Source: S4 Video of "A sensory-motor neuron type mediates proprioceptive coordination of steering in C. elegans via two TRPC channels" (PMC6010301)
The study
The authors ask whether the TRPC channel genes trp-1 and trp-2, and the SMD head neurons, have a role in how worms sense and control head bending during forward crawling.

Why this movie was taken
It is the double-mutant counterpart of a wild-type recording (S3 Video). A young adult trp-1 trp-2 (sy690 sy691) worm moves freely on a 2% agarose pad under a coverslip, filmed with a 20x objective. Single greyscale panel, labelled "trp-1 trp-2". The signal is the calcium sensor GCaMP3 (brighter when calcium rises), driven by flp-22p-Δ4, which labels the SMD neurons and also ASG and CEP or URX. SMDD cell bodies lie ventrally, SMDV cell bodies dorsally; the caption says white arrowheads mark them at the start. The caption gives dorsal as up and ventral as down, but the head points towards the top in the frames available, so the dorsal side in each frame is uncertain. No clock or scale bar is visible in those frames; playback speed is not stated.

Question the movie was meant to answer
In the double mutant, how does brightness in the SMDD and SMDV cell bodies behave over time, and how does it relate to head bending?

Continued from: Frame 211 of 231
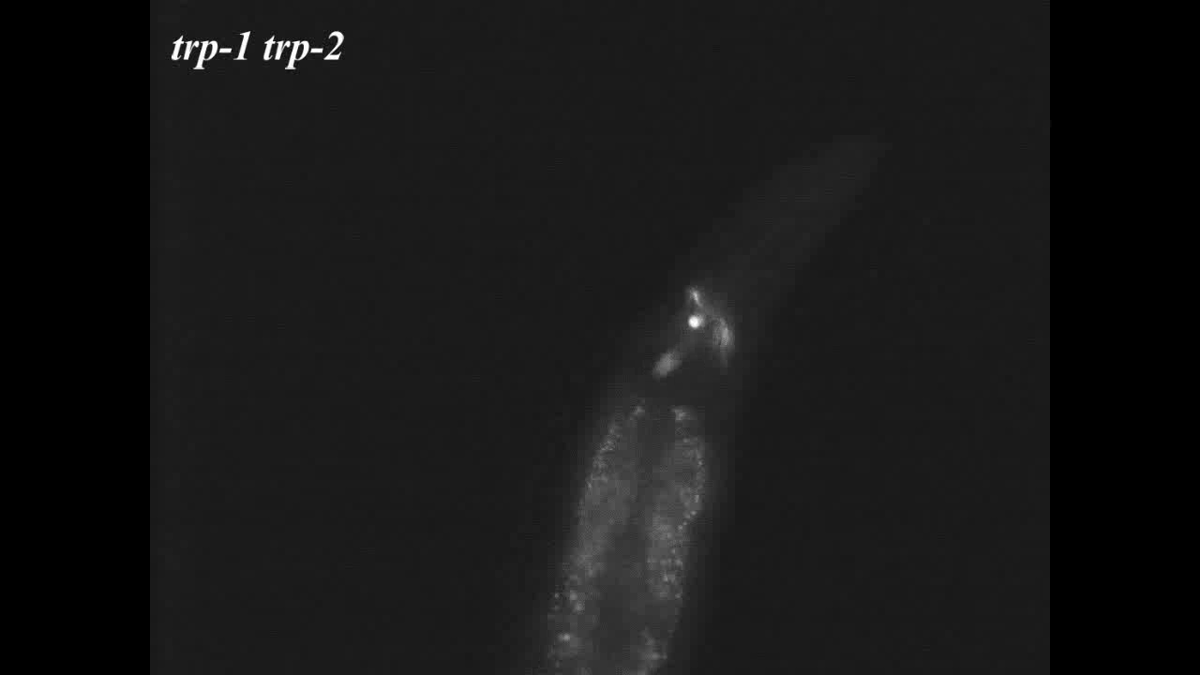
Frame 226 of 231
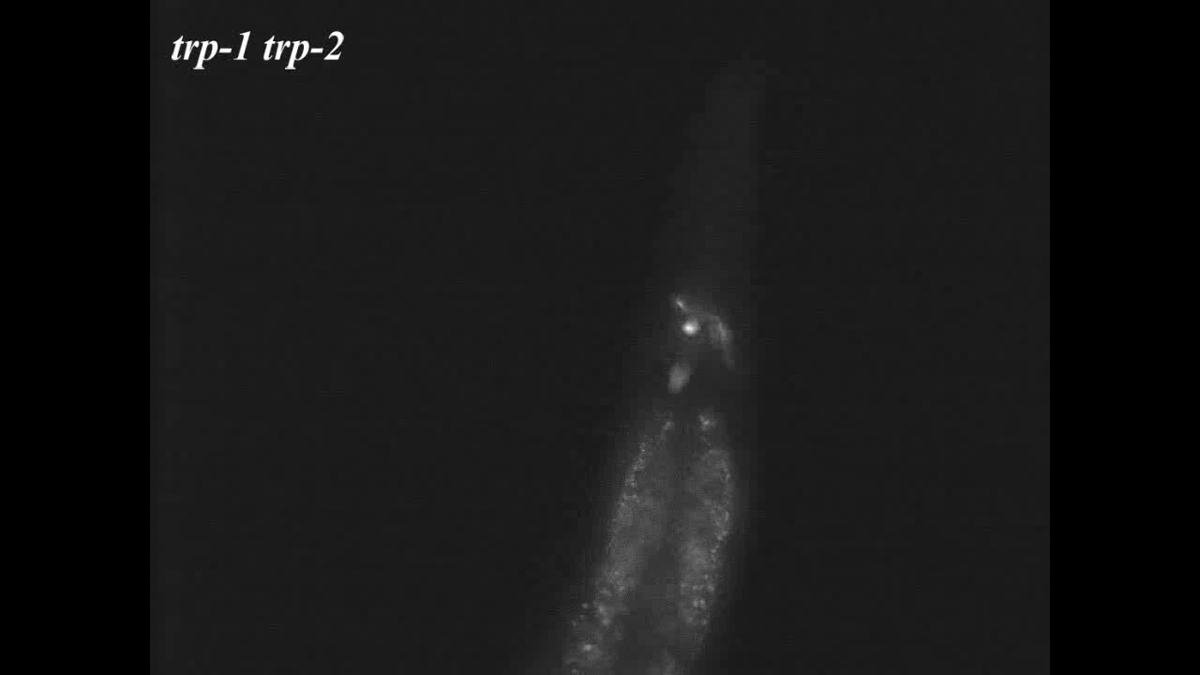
The worm finishes unwinding its second deep ventral bend. The head moves slowly toward dorsal while the trunk rotates ventrally beneath it, and it ends about in line with the trunk. Dorsal head muscle is probably starting to shorten as ventral muscle lengthens. The gut front shifts toward ventral and slips slightly backward, so the trunk counter-swings without forward progress.

In wild type, SMDV should fall and SMDD rise on this third approach from ventral. The SMDV soma dims clearly, losing about a fifth of its total light without becoming wider, which makes a real calcium fall likelier than defocus. This matches the fall at the last approach. The SMDD-side streaks lengthen and dim into a faint arc reaching the process ahead of SMDV, again fitting nerve-ring neurites turning with the neck, and no SMDD soma emerges. SMDV therefore follows bending in the normal direction, while SMDD shows no sign of its expected rise.

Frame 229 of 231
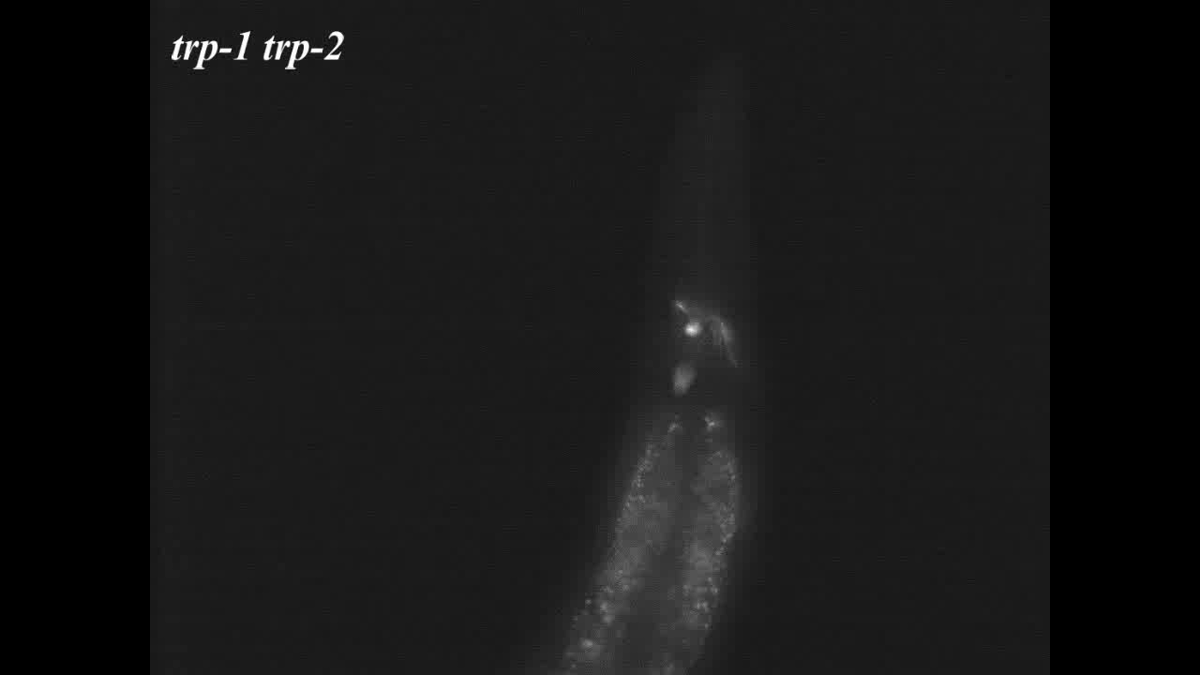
The worm carries its head on toward dorsal by one more small step, so that it passes through straight and leans very slightly toward the SMDV side. The gut front shifts toward ventral and slips very slightly backward, so head and trunk again swing against each other without forward progress. Dorsal head and neck muscle is probably shortening as ventral muscle lengthens.

In wild type, SMDV should keep falling and SMDD rise. The SMDV soma dims by a further trace, continuing its decline from the ventral bend. The SMDD-side arc becomes finer and slightly fainter, and the process ahead of SMDV thins with it, which fits neurites stretching as the ventral side lengthens. With the movie almost over, SMDV has brightened in both deep ventral bends and dimmed toward both deep dorsal ones, while the ventral side has never shown a dorsal-bend rise or a distinct SMDD soma. The double mutant thus seems to keep SMDV's coupling to bending and to lack SMDD's normal response, though SMDD's poor visibility keeps the second point less certain.

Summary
SMD motor neurons synapse onto head muscle on the side opposite their somata. In wild type, SMDV calcium rises in ventral and SMDD calcium in dorsal head bends [PMC4854516], and SMDD is thought to sense head-muscle stretch [PMC8560089]; TRP-1 and TRP-2 are candidate channels. The movie has no clock, so times are frame numbers; each image lasts about three frames.

The double mutant bends strongly both ways. It starts bent ventrally, crosses straight around frame 27 and bends deeply dorsal by 49. It returns through straight by 58 and is deeply ventral from about 70 to 90. It crawls forward only around 61–91, then backs up from about 95 to 133 as the head unwinds. A second deep dorsal bend peaks near 160, a second ventral bend near 193, and the head is about straight again by 226–229. Head muscle on the two sides presumably contracts alternately, with RMD and other motor neurons probably contributing.

The SMDV soma follows this cycle. It dims toward the first dorsal bend, brightens by about two-thirds or more in the ventral bend, dims again by 139, and repeats. The ventral (SMDD-side) signal is lowest in dorsal bends and roughly doubles in ventral ones.

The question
SMDV calcium still rises and falls with bending, in the normal direction: high in ventral bends (73–91, 184–202), low in dorsal ones (27–49, 139–163), with a correlation to ventral head angle near 0.86. Soma total light changes while gut brightness is steady, so focus is not the main cause. The peaks are clipped by the display, so the true swing is larger than it looks.

SMDD does not show its normal pattern. In the companion wild-type recording (S3 Video), SMDV is bright in the ventral bend and falls to about a fifth in the dorsal bend, while a distinct ventral SMDD soma more than doubles. In the mutant no such soma lights up in either dorsal bend, and the ventral side instead brightens with SMDV. This points to a defect mainly in SMDD. It stays provisional, because SMDD's soma is never resolved and its label points at streaky neurites. This is one worm per genotype with no rescue shown here, so the movies alone cannot assign the effect to these genes.

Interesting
1. The process ahead of SMDV and the ventral streaks rise with the SMDV soma in both ventral swings (from 52 and 169) but fall before it (from 91 and 196). They may be SMDV's neurites crossing to the ventral side, where calcium clears faster than in the soma, or SMDD firing out of phase. I'm confident of the timing but not of which neuron it is. GCaMP in SMDV or SMDD alone, with a calcium-insensitive red protein, would separate these.

2. SMDV's swing looks shallower than in wild type, with more light left in dorsal bends. Low confidence: saturation, display settings and bend depth differ between the recordings. Unsaturated ratiometric traces against bend angle would tell whether TRP-1 and TRP-2 also contribute to SMDV.

3. Ventral bends reach about 80 degrees but dorsal ones only about 40. The same paper's S2 Video caption describes ventral circling in this double mutant, and a silent SMDD, which should drive dorsal muscle, would bias the head this way. Two cycles in one worm cannot establish it, and coverslip drag may contribute. Comparing bend amplitudes in mutant, wild type and SMDD-specific rescue would test it.

